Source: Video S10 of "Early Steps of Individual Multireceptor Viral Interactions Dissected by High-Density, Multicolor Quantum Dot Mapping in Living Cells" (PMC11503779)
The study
The authors label three proteins (DC-SIGN, CD44 and galectin-9) on living human monocyte-derived immature dendritic cells with quantum dots of different colours, add GFP-tagged HIV-1 or SARS-CoV-2 virus-like particles (VLPs), and map how proteins and particles move on the basal membrane.

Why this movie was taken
It is one of four example movies used to illustrate how single VLPs were classified by their behaviour at the membrane. It is a reconstructed localization map, not raw fluorescence: each dot is one localization. Yellow, DC-SIGN; magenta, CD44; cyan, Gal-9; the VLP is green in the paper's other four-colour maps (colour not restated for this movie). Which VLP type is shown is not stated. TIRF imaging at 30 Hz, 37 °C, 90 s observation. Each frame accumulates 2 s of localizations; the printed T gives that window, from [0,2] s to [85.92,87.92] s. Single panel; scale bar 1 µm.

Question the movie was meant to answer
Is a VLP detected in this membrane region, when, and where relative to the three proteins?

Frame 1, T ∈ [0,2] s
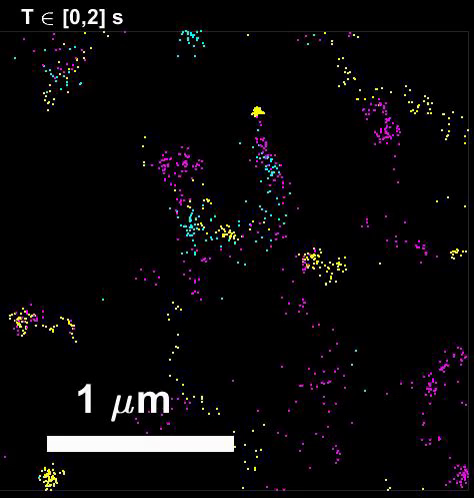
The basal membrane of a living immature dendritic cell is shown here through three proteins. DC-SIGN is a transmembrane lectin that binds mannose-rich glycans on viral envelopes. CD44 is a hyaluronan receptor that can link to cortical actin, and galectin-9 is a secreted lectin that can crosslink surface glycoproteins. From other work, such links and the actin cortex can slow receptors and hold them in shared regions, which might offer a virus several contacts at once. The experiment asks whether a VLP appears here, and whether it meets DC-SIGN alone or a mixed neighbourhood.

In this first 2 s, the membrane is already unevenly organized. CD44 and galectin-9 share a U-shaped territory with arms roughly half a micrometre apart, and a DC-SIGN patch lies where the arms join. DC-SIGN shows contrasting mobility: one spot under 100 nm wide at the tip of an arm is nearly immobile, while strung-out localizations elsewhere suggest diffusing molecules. Because one quantum dot can be localized up to about 60 times per window, a tight cluster may be one confined receptor rather than many. Dark areas may simply lack labelled molecules. I see no convincing VLP cluster, so this probably represents the membrane before detectable particle contact.

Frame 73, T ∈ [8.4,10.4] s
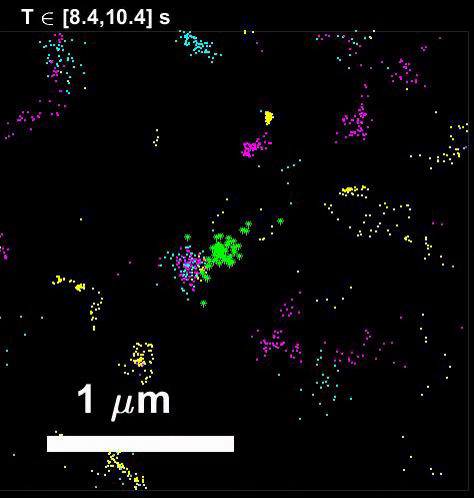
A VLP has reached this patch of basal membrane and is slowing beside a mixed CD44/galectin-9 spot. Its first localizations, between about 7.8 and 8.8 s, are few and scattered over a few hundred nanometres; most now pack into a core under 200 nm wide, as expected if a loosely held particle gains contacts. It could also have been moving in the narrow cell-substrate gap before settling. One isolated mark shaped like a VLP localization sits on the spot's rim at about 5.7 s, but its identity is uncertain.

The CD44/galectin-9 spot had condensed by the [4.08,6.08] s window, so the clearly detected particle probably did not create it. The VLP core sits roughly 0.2 µm from the spot's centre, touching its edge, where DC-SIGN localizations also lie. DC-SIGN had crossed within about 0.15 µm of the landing site roughly a second before the particle appeared. Proximity does not show which molecule, possibly unlabelled, holds the particle.

The U-shaped "territory" I described broke up within seconds, so it was probably the overlapping paths of a few molecules. A CD44 crossed from the left arm to the right by [2.16,4.16] s and became tightly confined there, while the right arm's galectin-9 thinned out, so their association was transient. The nearly immobile DC-SIGN persists.

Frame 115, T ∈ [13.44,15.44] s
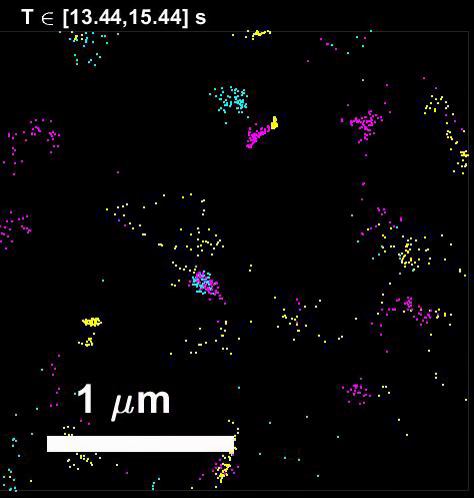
The VLP did not stay: its hold beside the CD44/galectin-9 spot loosened, and it was undetectable by about 12.7 s, roughly 5 s after first detection. The dense core dissolved by about 10 s, and the remaining localizations spread over roughly 0.4 µm before stopping. This suggests weak contacts giving way, so the slowing I described was only a brief pause. The particle probably diffused out of TIRF range. Fading GFP could also broaden and end the track. Uptake is less likely, since clathrin-mediated virus entry usually takes tens of seconds in other systems (clathrin stayed with dengue virus for about 83 s on average [PMC2592694]).

The CD44/galectin-9 spot outlasts the particle, shifting about 0.15 µm and tightening after some galectin-9 roamed alongside the dispersing VLP. It therefore neither needs the VLP nor suffices to retain it. DC-SIGN does not retain it either: about a dozen DC-SIGN localizations gather on the boundary between particle and spot at roughly 9.6–10.5 s, just as the core loosens. DC-SIGN contact during the pause is thus possible, but it was not enough to keep the particle. More mobile DC-SIGN crosses the vacated area afterward.

Elsewhere, confined CD44 stretches to touch the nearly immobile DC-SIGN, while a galectin-9 patch drifts about 0.4 µm toward them, showing how fluid these neighbourhoods are.

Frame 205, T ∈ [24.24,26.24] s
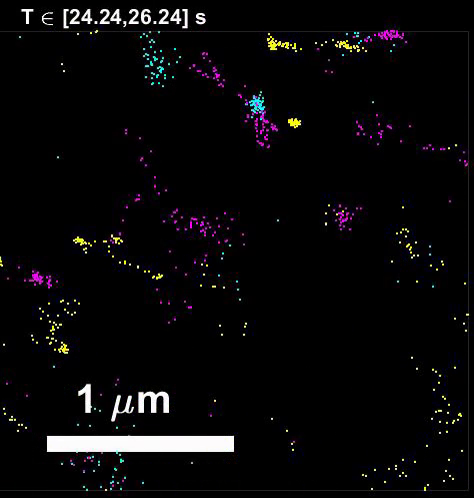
The membrane keeps rebuilding its protein neighbourhoods with no VLP detectable, and the CD44/galectin-9 spot where the particle paused is now gone. It spread by the [15.12,17.12] s window, partly regathered, then lost its compact form by [20.64,22.64] s, leaving a sparse mixed remnant for a few seconds more. It therefore outlasted the particle by only seconds. Both proteins probably diffused away, although quantum-dot blinking could hide some molecules.

A new association forms elsewhere. The galectin-9 patch tightens to roughly 0.1 µm while the neighbouring confined CD44 stretches toward it, and by the current window they overlap. A second CD44 track also reaches the patch. Galectin-9 crosslinking CD44 glycans could explain this, but so could a shared cortical compartment or chance encounters.

DC-SIGN does not join: it creeps about 0.1 µm away between roughly 17 and 24 s in small steps, never spreading beyond about 80 nm in any 2 s. My "nearly immobile" therefore needs correcting; its tight confinement slowly wanders, as expected if its anchor or compartment moves or if it shifts between neighbouring binding sites.

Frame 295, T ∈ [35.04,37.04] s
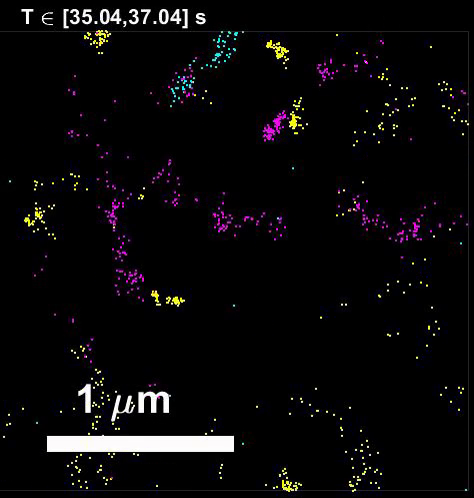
The membrane keeps swapping molecular partners with no convincing VLP cluster present. Galectin-9 and confined CD44 separate: galectin-9 stretches out, still touches CD44 in the [27.84,29.84] s window, and has largely left by [29.52,31.52] s. CD44 then stays compact alone, so visible galectin-9 is not needed to confine it. The crosslinking I suggested must have been brief, if it occurred, though unlabelled galectin-9 could remain.

CD44 next extends toward the confined DC-SIGN and touches it by [32.4,34.4] s. DC-SIGN stays tight for a couple of seconds more and loosens only around 36 s, so contact alone did not free it. This repeats their earlier contact, so they probably roam neighbouring cortical compartments rather than bind stably.

Farther away, another DC-SIGN and CD44 overlap by [26.16,28.16] s and remain within about 0.2 µm of each other while shifting over a few tenths of a micrometre. By now CD44 is strung out while DC-SIGN occupies compact spots beside it. This longer companionship hints at shared confinement or weak association. Mixed receptor neighbourhoods therefore form without a detectable particle.

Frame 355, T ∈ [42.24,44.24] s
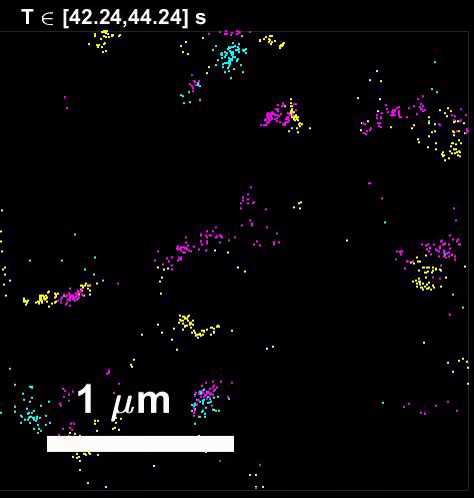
The membrane is forming both longer-lived and fleeting receptor neighbourhoods, still without a convincing VLP cluster. The confined CD44 and DC-SIGN now overlap within roughly 0.2 µm from about the [37.44,39.44] s window to [39.84,41.84] s. They then partly separate but still touch, so neighbouring compartments, as I proposed, no longer suffice: they probably shared one for several seconds, with weak binding also possible.

The more distant DC-SIGN/CD44 pair breaks up. Both spread by [37.44,39.44] s, and CD44 has largely left by [41.04,43.04] s, as expected of a loose association. DC-SIGN is compact again nearby, though it may be a different molecule.

DC-SIGN also briefly joins a galectin-9/CD44 patch, then leaves by [39.84,41.84] s. Elsewhere, sparse CD44 and galectin-9 gather into a new shared spot about 0.2 µm wide within roughly a second. Diffusing molecules becoming trapped together, or galectin-9 crosslinking CD44, could explain this, so mixed spots recur without visible virus.

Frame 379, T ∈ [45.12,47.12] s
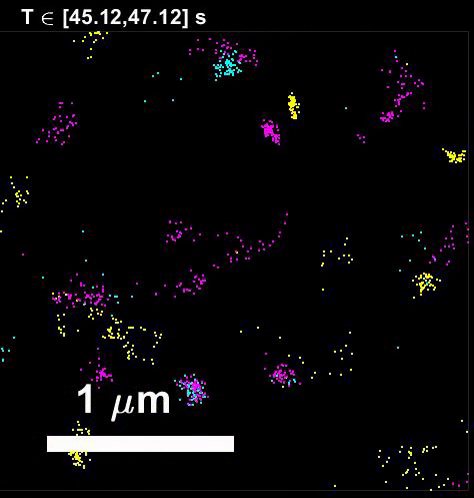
The membrane is now separating some partners while holding others, still with no convincing VLP cluster. The confined CD44 and DC-SIGN part by roughly 0.2 µm and each becomes compact again. Their overlap was therefore reversible, and neither needs the other to stay confined.

The new CD44/galectin-9 spot instead persists and tightens. Around 45 s a CD44 trail runs from it to a site about 0.5 µm away, where CD44 is promptly confined. Because CD44 also stays behind, the spot probably held at least two CD44 molecules, one of which escaped. Such fast travel between pauses resembles hopping between compartments or binding sites, so any galectin-9 crosslink holds CD44 unevenly.

Nearby, a DC-SIGN leaves its compact patch and travels toward a CD44/DC-SIGN cluster, then roams alongside without settling. That cluster loosens as its CD44 spreads and its DC-SIGN thins, so this encounter produced no stable mixed neighbourhood.

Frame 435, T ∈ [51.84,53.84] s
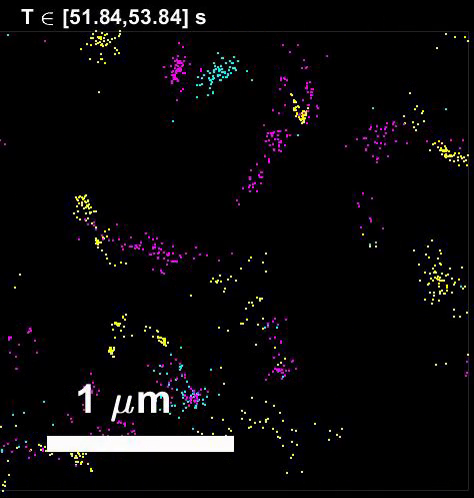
Galectin-9 and CD44 are behaving in two ways, with still no convincing VLP cluster. In the persistent shared spot, both spread over about 0.25 µm in the [48.48,50.48] s window, regather by [50.64,52.64] s, and now extend the same way beyond their common core. These joint excursions strengthen the case for a physical link, perhaps galectin-9 crosslinking, although a flexible shared compartment would look similar. By contrast, the older galectin-9 patch loses its overlapping CD44: tracks leave on opposite sides, one becoming compact about 0.2 µm away, yet galectin-9 remains gathered. Visible CD44 is therefore not required to hold it there.

The other departing CD44 probably travels to the confined DC-SIGN, where CD44 now surrounds it. DC-SIGN loosens after tightening around 49–51 s, and its former CD44 neighbour extends about 0.3 µm away, so its partners can change within seconds. Another DC-SIGN passes along an elongated CD44 track without settling into it.

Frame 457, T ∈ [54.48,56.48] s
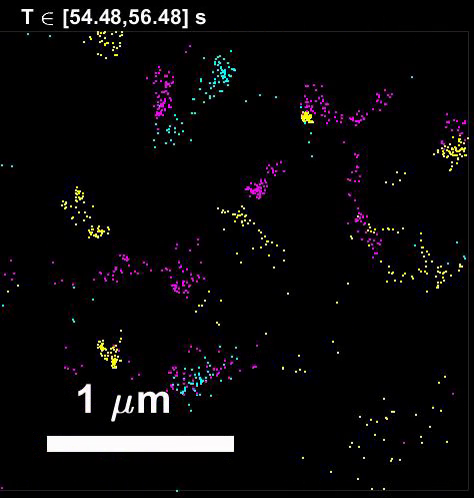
The persistent CD44/galectin-9 spot deforms as a unit, with still no convincing VLP cluster. Both proteins shift roughly 0.1 µm and stretch in the same new direction, as expected if galectin-9 crosslinks CD44 or one flexible compartment holds both. A neighbouring CD44 trails toward the spot by [54,56] s and may have joined it, accounting for part of the stretch.

The confined DC-SIGN tightens again to under 100 nm while CD44 moves to one side and trails up to about 0.5 µm away, so that partner did not hold it. The former CD44 neighbour settles about 0.5 µm away.

Near the older galectin-9 patch, some galectin-9 appears about 0.4 µm away by [53.04,55.04] s. The recently departed CD44 then extends to meet it, suggesting re-encounter rather than permanent separation.

Elsewhere, a broad DC-SIGN cluster disperses, and some of its localizations reach an advancing CD44 track. This contact is too recent to distinguish binding from crossing paths.

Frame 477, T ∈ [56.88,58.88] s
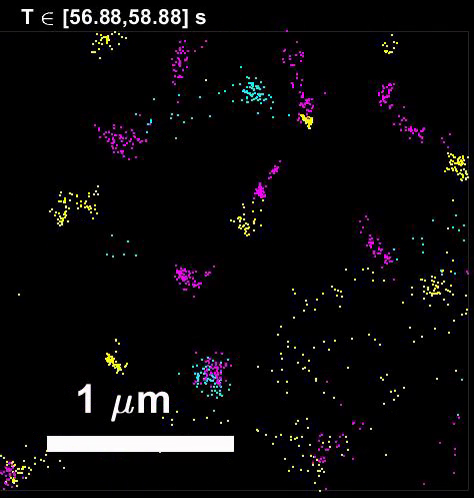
The membrane retains its mixed CD44/galectin-9 spot while other encounters dissolve, with still no convincing VLP cluster. After stretching, both proteins regather by [55.92,57.92] s into one spot about 0.2 µm wide, shifted slightly along the stretch. Returning together again favours a link or shared flexible compartment over chance overlap.

The CD44 that re-met stray galectin-9 gains no lasting partner. From about 57 s, CD44 appears at a new site some 0.3 µm away while other CD44 moves the opposite way, so at least two molecules were probably there. The main galectin-9 patch drifts about 0.2 µm and regathers without CD44.

The advancing CD44 and DC-SIGN also separate, so they probably just crossed paths. Nearby, sparse DC-SIGN localizations spread over almost a micrometre, consistent with fast free diffusion, whereas the confined DC-SIGN stays compact with CD44 still touching it. A new CD44/DC-SIGN overlap forms at the region's edge.

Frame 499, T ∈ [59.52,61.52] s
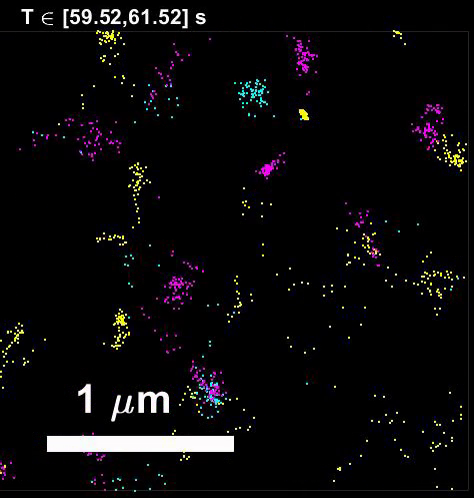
The membrane keeps its mixed CD44/galectin-9 spot while single receptors hop between resting sites, with still no convincing VLP cluster. The spot narrows and elongates in both proteins by [57.84,59.84] s and remains overlapped, but CD44 now extends beyond galectin-9 on one side, so any coupling is loose. A sparse CD44 trail from its neighbour also points toward the spot, hinting at exchange, and a few DC-SIGN localizations have just reached its edge.

DC-SIGN shows the hopping best. One compact molecule shifts about 0.2 µm and tightens again. Another probably follows a curved path over half a micrometre, pausing at its end. Crossing between cortical compartments, or between transient binding sites, could produce this.

The confined DC-SIGN tightens as CD44 retreats about 0.3 µm, again showing that visible CD44 does not hold it. The edge CD44/DC-SIGN overlap proves fleeting, losing DC-SIGN by [58.8,60.8] s, while two new contacts form: CD44 approaches a compact DC-SIGN, and DC-SIGN enters a CD44 track.

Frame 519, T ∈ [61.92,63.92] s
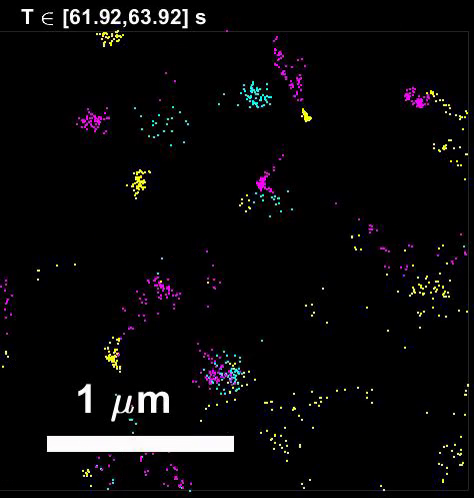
The persistent mixed spot begins to resolve into neighbouring CD44 and galectin-9 positions, with still no convincing VLP cluster. Both spread over about 0.25 µm by [60.72,62.72] s, then regather with centres roughly 0.1 µm apart and edges overlapping. This weakens the case for a tight galectin-9 crosslink; a shared compartment with separate resting sites now fits at least as well.

DC-SIGN meanwhile traces much of the spot's rim: its localizations line roughly half the perimeter between about 60 and 63 s, with few inside, and then leave. A mobile receptor skirting the spot without settling fits a barrier or crowded interior, though it could be a chance path.

CD44 nearby also spreads and sends a trail that reaches a compact DC-SIGN by about [60.72,62.72] s. DC-SIGN extends about 0.2 µm away, then tightens there, while most CD44 regathers near its former site, so the contact captured neither.

At the region's edge, CD44 moves about 0.2 µm and condenses; DC-SIGN then extends to touch it, suggesting loose companionship. The confined DC-SIGN stays tight as CD44 touches and retreats. Elsewhere, sparse galectin-9 newly reaches a confined CD44, while another galectin-9 population loses its CD44 neighbours.

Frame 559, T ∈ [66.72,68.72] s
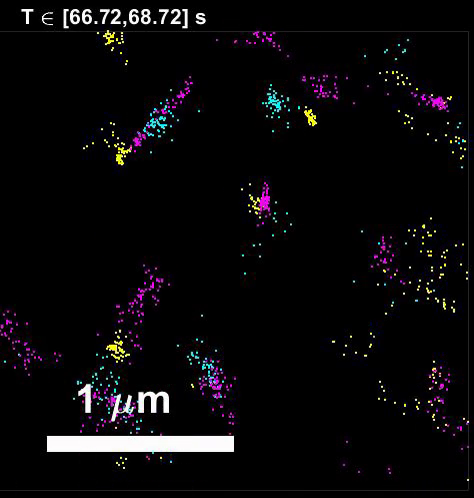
The membrane assembles a brief three-protein neighbourhood, with still no convincing VLP cluster, so virus is not needed to bring these proteins together. A compact CD44 leaves its resting site, reaches sparse galectin-9 about 0.4 µm away by [63.6,65.6] s, then runs through it as a narrow track roughly 0.5 µm long. Galectin-9 becomes denser and stretches along the same axis. A transient crosslink could explain this, as could an elongated corridor in the cortex. DC-SIGN separately hops about 0.3 µm to CD44's old site, then turns and tightens at the track's end.

The persistent mixed spot spreads by [64.32,66.32] s and regathers elongated, with CD44 and galectin-9 offset by about 0.1 µm but still overlapping. CD44 from its neighbour bridges to it before this regathering, supporting exchange, then trails back toward compact DC-SIGN.

Centrally, confined CD44 shifts about 0.1 µm against DC-SIGN while sparse galectin-9 thins out beside it, so CD44's neighbours change without ending its confinement.

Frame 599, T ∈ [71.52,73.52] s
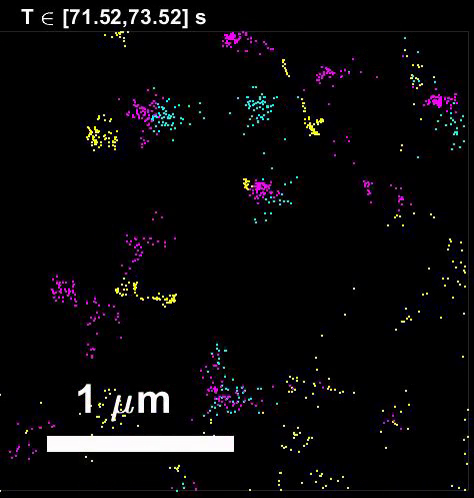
The three-protein neighbourhood comes apart within about 2 s, with still no convincing VLP cluster. DC-SIGN hops roughly 0.15 µm away by [69.12,71.12] s and settles there, while CD44 contracts from its long track into a patch against galectin-9. They remain side by side with only partial overlap, which argues for neighbouring confinement or a loose crosslink rather than a rigid complex.

The persistent mixed spot lengthens by [69.12,71.12] s, then bends, with both proteins following the same new outline. This restores some support for the coupling I had doubted, though a deforming compartment fits too. DC-SIGN leaves its compact site, reaches the spot's edge by [69.84,71.84] s, then withdraws and tightens elsewhere, so the spot does not capture it. The other CD44/galectin-9 population nearby disperses by [68.4,70.4] s.

Centrally, DC-SIGN briefly flanks confined CD44 and then tightens at its edge as sparse galectin-9 returns, so loose three-protein contacts recur without visible virus.

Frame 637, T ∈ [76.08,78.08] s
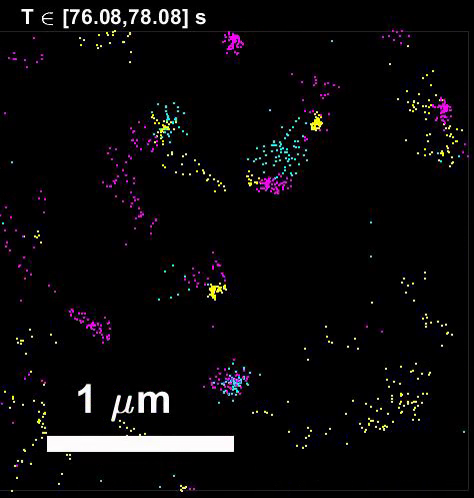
The membrane exchanges receptors around confined neighbours, with still no convincing VLP cluster. In the three-protein neighbourhood that had come apart, DC-SIGN crosses back past CD44 and overlaps galectin-9 by [74.64,76.64] s, while CD44 spreads into a track about 0.5 µm long. A fresh DC-SIGN trail now runs away from galectin-9, so this contact probably lasted only seconds. A receptor leaving one compartment for another fits better than a stable complex.

Centrally, CD44 stays confined as its sparse galectin-9 disappears and the older galectin-9 patch moves in from about 0.3 µm away, lying against it opposite DC-SIGN. Galectin-9 thus changes around CD44 without freeing it.

The persistent mixed spot rounds up to about 0.2 µm by [73.68,75.68] s, with both proteins closely overlapping. Their repeated joint recovery supports a link or shared flexible compartment and weakens my separate-resting-sites idea. Elsewhere, a tight DC-SIGN hops about 0.25 µm and retightens; CD44 and sparse galectin-9 then appear beside it.

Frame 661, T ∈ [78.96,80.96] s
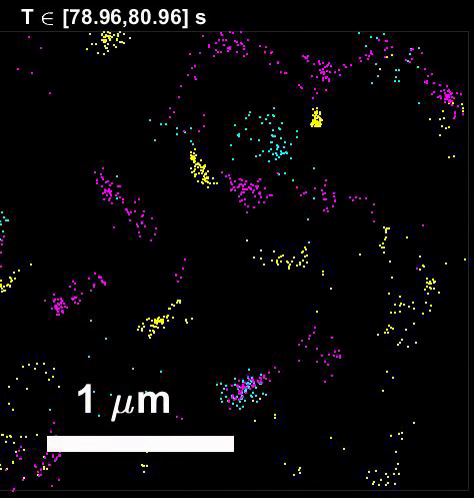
The membrane now releases several receptors from resting sites as partners separate, with still no convincing VLP cluster. In the broken-up three-protein neighbourhood, the DC-SIGN/galectin-9 contact proves brief: by [77.52,79.52] s DC-SIGN has left and that galectin-9 patch has itself thinned to a few localizations. DC-SIGN trails to the central CD44's edge, then gathers into an elongated patch just short of it. The old CD44 track shortens separately. Each molecule may be finding its own compartment, although the galectin-9 dot may simply have blinked off.

Central CD44 spreads sideways and shifts about 0.15 µm, leaving a gap from the older galectin-9 patch, which loosens. Their renewed association was also reversible.

The retightened DC-SIGN hops again, about 0.35 µm, after its CD44 and galectin-9 neighbours fade, so those contacts did not anchor it. Another DC-SIGN stays tight while CD44 tracks branch past it, so confinement is selective, perhaps reflecting an unlabelled anchor.

The persistent mixed spot stretches, CD44 and galectin-9 following the same axis, again consistent with loose coupling or a shared deforming compartment.

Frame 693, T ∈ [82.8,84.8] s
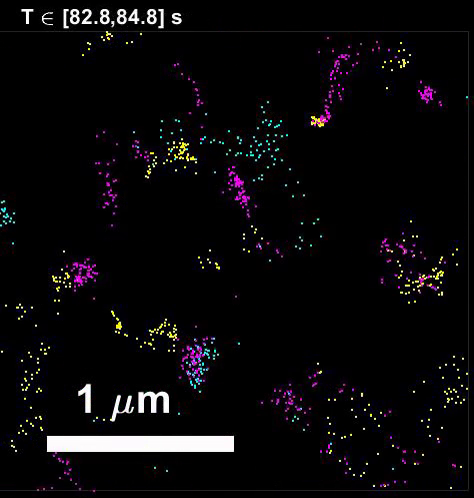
The persistent mixed spot now relocates as a unit: CD44 and galectin-9 stretch together, then both regather 0.2–0.3 µm away by [82.32,84.32] s, still overlapping. This shared hop strengthens the case for a physical link, perhaps galectin-9 crosslinking, because a compartment fixed in the cortex would not be expected to carry both along; a moving compartment remains possible. Finer motion agrees: since about 43 s their half-second position fluctuations have been correlated (r about 0.65), whereas neither follows the central CD44 or the tight DC-SIGN, so this is not whole-membrane movement. The coupling may be partial: a CD44 trail runs the opposite way to a looser CD44 patch with sparse galectin-9.

DC-SIGN had been almost immobile nearby, then travelled toward the spot's new site before the spot arrived. It touches the spot's edge and moves on, pausing about 0.4 µm beyond, so the spot again fails to capture it. Another DC-SIGN stays tight even as a narrow CD44 track reaches and overlaps it, as expected if something unlabelled anchors it.

Centrally, DC-SIGN retreats about 0.15 µm from confined CD44 into sparse galectin-9. No convincing VLP cluster accompanies these exchanges.

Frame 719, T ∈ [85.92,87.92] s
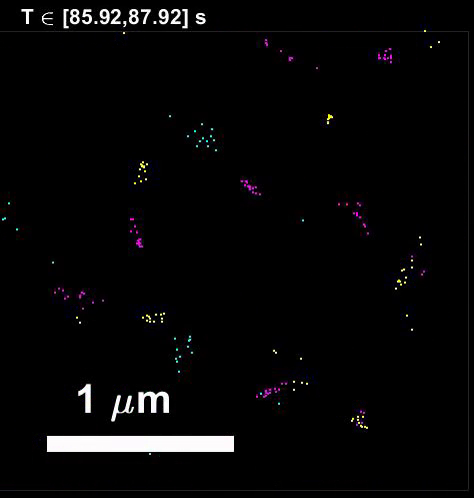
The basal membrane has not suddenly lost its receptors: localizations thin together in all three channels because the recording probably ends near 86.3 s, leaving less than half a second of data in the last window. No convincing VLP cluster has reappeared, so the visit at roughly 7.8–12.7 s remains the only one clearly seen here, a brief pause beside CD44/galectin-9.

The persistent mixed spot does change. CD44 shrinks to a small core by [84.72,86.72] s and is nearly absent after about 85.4 s, while galectin-9 stays. That absence lasts under a second before the recording stops. The spot's CD44 also vanished for about half a second near 75.8 s and then returned, so this could be quantum-dot blinking rather than departure. It therefore says little against the physical link I favoured after their joint hop, though galectin-9 appearing without CD44 argues against mere signal bleed-through.

Centrally, DC-SIGN shifts about 0.2 µm and tightens beside other CD44, and galectin-9 then moves toward the vacated site. The tight DC-SIGN elsewhere stays confined as its CD44 withdraws, again fitting an unlabelled anchor.

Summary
On the dendritic cell's basal membrane, receptors alternate between brief confinement and diffusion or hops, so neighbourhoods of DC-SIGN, CD44 and galectin-9 keep reforming. Cortical compartments, weak binding and galectin-9 crosslinking could all contribute. In other work, CD44 pauses for seconds when tethered to the cytoskeleton [PMC7548125] and galectin-9 organizes CD44 on dendritic cells [PMC12456409]. A mixed CD44/galectin-9 spot condensed by the [4.08,6.08] s window. A VLP was detected from about 7.8 s, slowed at the spot's edge, loosened by about 10 s and was gone by about 12.7 s. The spot lost its compact form by [20.64,22.64] s.

Rearrangement continued without visible virus. CD44 and DC-SIGN overlapped at about 37–42 s, then parted. A new CD44/galectin-9 spot formed around 43 s, repeatedly deformed and regathered, and relocated 0.2–0.3 µm by [82.32,84.32] s. DC-SIGN skirted its rim at about 60–63 s without settling. A three-protein contact formed around 66–68 s and came apart by about 71 s. Localizations thin at the end because the recording probably stops near 86.3 s.

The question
Partly answered. A VLP is clearly detected once, at about 7.8–12.7 s, and is gone by the [13.44,15.44] s window; one isolated mark on the spot's rim at about 5.7 s is of uncertain identity. Its core lay about 0.2 µm from the centre of a CD44/galectin-9 spot, touching its edge. DC-SIGN was also near: it crossed within about 0.15 µm of the landing site a second before, and about a dozen localizations gathered between particle and spot at 9.6–10.5 s, as the core loosened. All three proteins were therefore close at some point, and none can be excluded as the contact or was enough to keep the particle. No VLP mark appears in later windows. A companion movie, by contrast, shows a particle still engaged in every window sampled across its recording, so this one is an arrival followed by loss. The movie cannot distinguish departure from the TIRF field from GFP fading, and the VLP type is not stated.

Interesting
1. CD44 and galectin-9 deform and relocate together from about 43 to 84 s, and their half-second position fluctuations are correlated (r about 0.65) while unrelated patches are not. This could mean loose crosslinking or a shared moving compartment. I am confident of the co-motion, less of its cause. CD44's absence in the last second may only be blinking. Lactose, which blocks galectin binding, with sucrose as control, should reduce shared motion if crosslinking matters.

2. Some DC-SIGN stays tight as CD44 arrives and leaves, yet can creep or hop about 0.1–0.35 µm. It may be held by an unlabelled anchor or by the cortex. I am confident that visible CD44 is not needed, but not about the anchor. Mild actin disruption and DC-SIGN tail mutants would test this.

3. The VLP paused beside a spot that formed before it was clearly detected, and DC-SIGN gathered there only briefly. Such spots might slow virus, but this is one event and could be chance. Comparing many arrivals with randomized positions, then repeating with CD44, galectin-9 or DC-SIGN depleted and with envelope-free particles, would test it.

